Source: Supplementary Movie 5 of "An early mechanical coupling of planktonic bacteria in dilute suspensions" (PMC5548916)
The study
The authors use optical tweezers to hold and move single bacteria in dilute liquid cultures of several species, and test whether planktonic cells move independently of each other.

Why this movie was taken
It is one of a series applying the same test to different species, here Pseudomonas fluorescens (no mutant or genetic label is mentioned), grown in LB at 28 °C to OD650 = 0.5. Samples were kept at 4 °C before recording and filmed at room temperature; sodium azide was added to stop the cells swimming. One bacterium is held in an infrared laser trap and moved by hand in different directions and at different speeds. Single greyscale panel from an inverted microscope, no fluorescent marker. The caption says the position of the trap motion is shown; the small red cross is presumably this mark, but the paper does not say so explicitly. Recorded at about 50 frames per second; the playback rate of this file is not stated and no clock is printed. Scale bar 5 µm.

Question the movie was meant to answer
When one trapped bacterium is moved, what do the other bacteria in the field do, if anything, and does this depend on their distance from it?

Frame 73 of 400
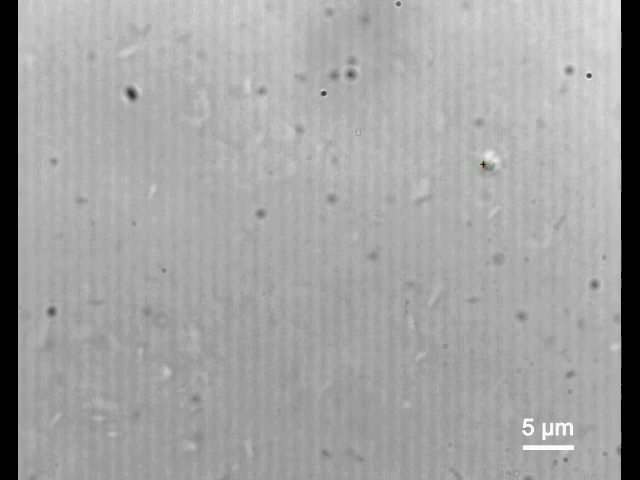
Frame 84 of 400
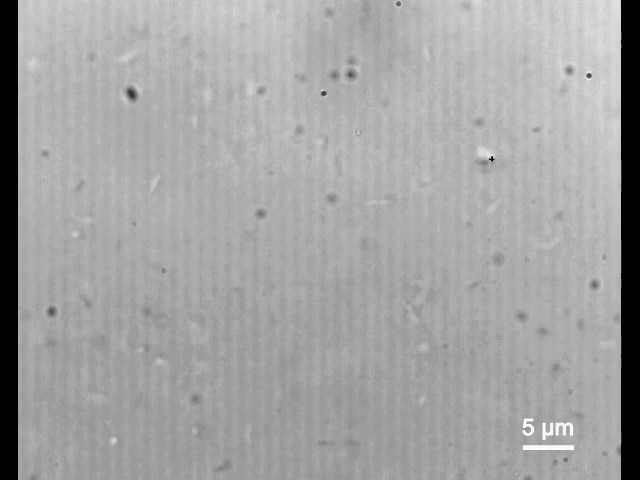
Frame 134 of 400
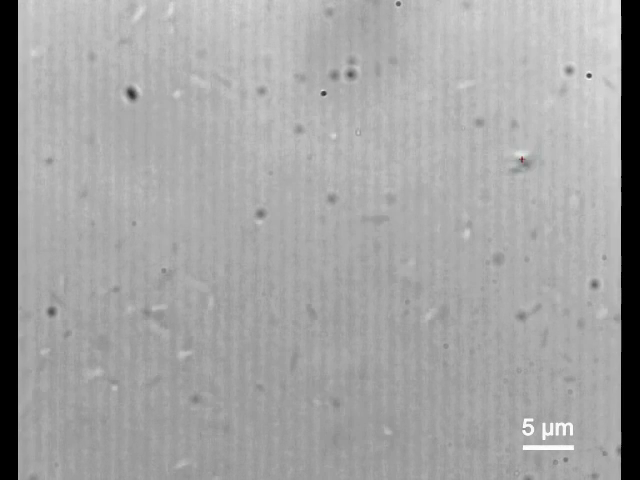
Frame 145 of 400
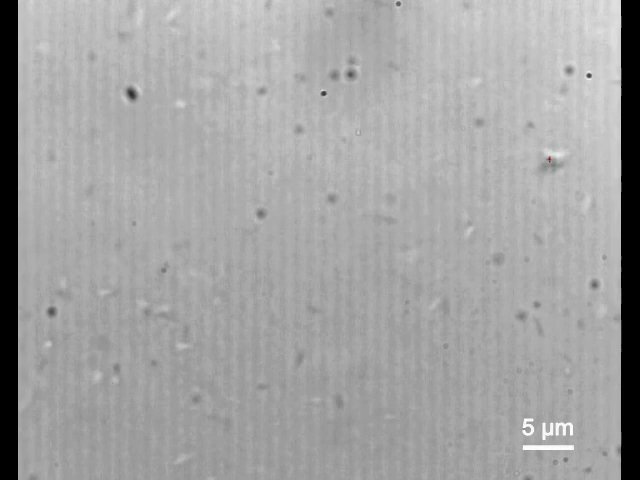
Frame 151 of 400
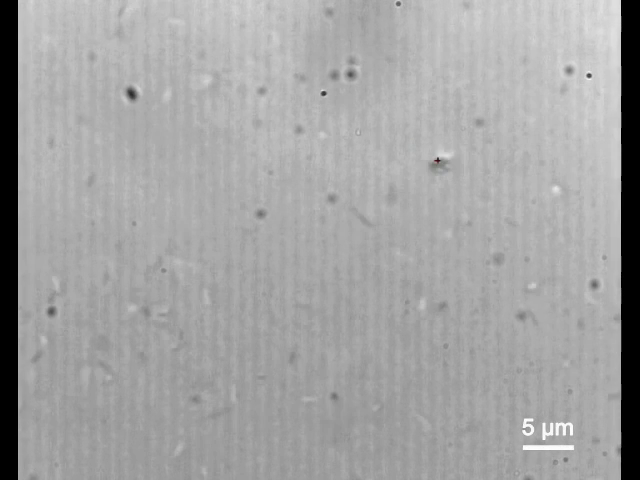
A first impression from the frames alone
Untouched neighbours move with one trapped cell, reverse when it reverses and nearly stop when it stops. Seen: with the motors presumably stopped by azide, free rods only wander until the first pull. Then cells several body lengths away, with no visible material between, follow it: 1.4-1.8 µm for a 6 µm stroke and back (73-84), and about 5 µm with a 14 µm return (84-134). This repeats until about frame 366 for both lines of pull. The mean following is roughly a quarter of the load's step within 5 µm, a fifth at 8-13 µm, a tenth at 13-20 µm and a few per cent beyond 30 µm. Inference: planktonic cells in this dilute culture are mechanically coupled. Viscous flow must contribute; an invisible extracellular network (DNA, polysaccharide, appendages) could add to it.

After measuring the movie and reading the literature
Bacteria follow a dragged neighbour like stirred fluid
When one trapped bacterium is dragged through a thin culture, free cells around it move the same way within the same time step, less and less with distance, in a pattern that pushed water alone could produce, although an invisible soft network cannot be excluded.

No control in the movies opened can settle the cause: no empty moving trap, cell-free bead or treated P. fluorescens. What follows separates what is seen from what is inferred.

Seen. In this dilute Pseudomonas fluorescens culture, free cells hardly move while the trap is still and follow when it is dragged. Over 62 moving steps, following averages 0.21 of the load's step at 4-6 µm, 0.13 at 10-13, 0.08 at 16-20 and 0.01-0.02 beyond 30 µm. Within 3.5-20 µm, 811 of 928 displacements have the right sign, and shuffled strokes give nothing (effective radius 1.59 µm against 0.006±0.14). Many features do not move, so medians are lower. The file has only 168 distinct images, limiting timing to one step.

The field resembles fluid pushed by a small object. Its fitted radius is nearly level in the 5 bins out to 20 µm; cells ahead and behind move about 2.5 times more than those beside, where ideal flow gives 2. Most response falls in the same step, and strokes late in the movie pull as well as early ones. In Movie 6, Pseudomonas stutzeri, the radius is 1.80-2.55 µm in 7 of 7 bins out to 60 µm.

Against this, the 3 bins beyond 20 µm here fall to 0.84-1.03 µm, slow steps give a larger radius than fast ones, there is a small delayed forward motion, and a stricter mask cuts the radius to about 1.0 µm and cannot separate 1/r from exponential decay.

Inferred. Viscous flow is the likeliest main cause, about 0.65. A soft continuous network would give almost the same pattern, and 7 stops without recoil do not exclude it. The radius exceeds my estimate of 0.9 µm for one rod; extra trapped cells, flagella or a coat are untested explanations.

The source paper reports this behaviour for this movie and attributes it to an extracellular network. Its argument against hydrodynamics rests on B. subtilis pairs (Supp. Fig. 18) and on PBS and bead controls (Supp. Fig. 16 as caption only). A referee had proposed 1/r flow, and another called the rebuttal a single-point argument. The bead response of about 0.02 µm is far below the roughly 1 µm that I calculate for a free bead, but I could not read the passive bead's trap state.

The finding is therefore already published. What was not found in print is only this fit to two movies, and ordinary fluid entrainment is long-established physics.

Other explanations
(1) Viscoelastic polymer network (authors' reading), about 0.25 as main cause. For: B. subtilis washing, enzyme, hag and storage-modulus results; the fall beyond 20 µm; the size excess; the delayed forward creep. Against: no weakening with repeated dragging; no cut-off in Movie 6. A homogeneous viscous fluid, polymer solution and soft elastic continuum all give nearly the same 1/r pattern, and absence of recoil with the load held (7 stops) does not tell them apart.
(2) Discrete tethers between cells, <0.05: would not give following on all sides with this angular pattern.
(3) Drift or stage motion, <0.02: marks on the optics stay put by eye, motion depends on distance and the shuffle null is zero.
(4) Effects of the moving laser, about 0.05: no empty-trap control.
(5) Swimming or collective motion, <0.02: little motion with the trap still, azide present.

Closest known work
Nearest: PMC5548916 (opened), the same movie and observation, explained by an extracellular network; its peer review already raises the 1/r flow explanation. Left as new: only the distance, angle and timing fit of Movies 5 and, for distance, 6. PMC9966259 (opened, keyword passages only): same group, eDNA and clustering of B. subtilis; passages returned show no dragging test. PMC10444761 (not opened, abstract opening only): hydrodynamic correlations of colloid pairs. Searches found no flow re-analysis of these movies.

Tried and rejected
A strict mask (67% of field removed) gave radius about 1.0 µm and exponent 1.21-1.23±0.1; a light mask (20%) gave 1.6 µm. The absolute radius therefore depends on the mask by about 1.5-fold. With the strict mask, costs for power-law, exponential, linear and non-directional decay were 6.80, 6.81, 6.98 and 7.19, so only the non-directional model is clearly worse. A filter for fixed positions removed nothing, so its second set of rows is a duplicate. In Movie 6 angle and lag were not tested. Frame-level timing was dropped because of padded frames.

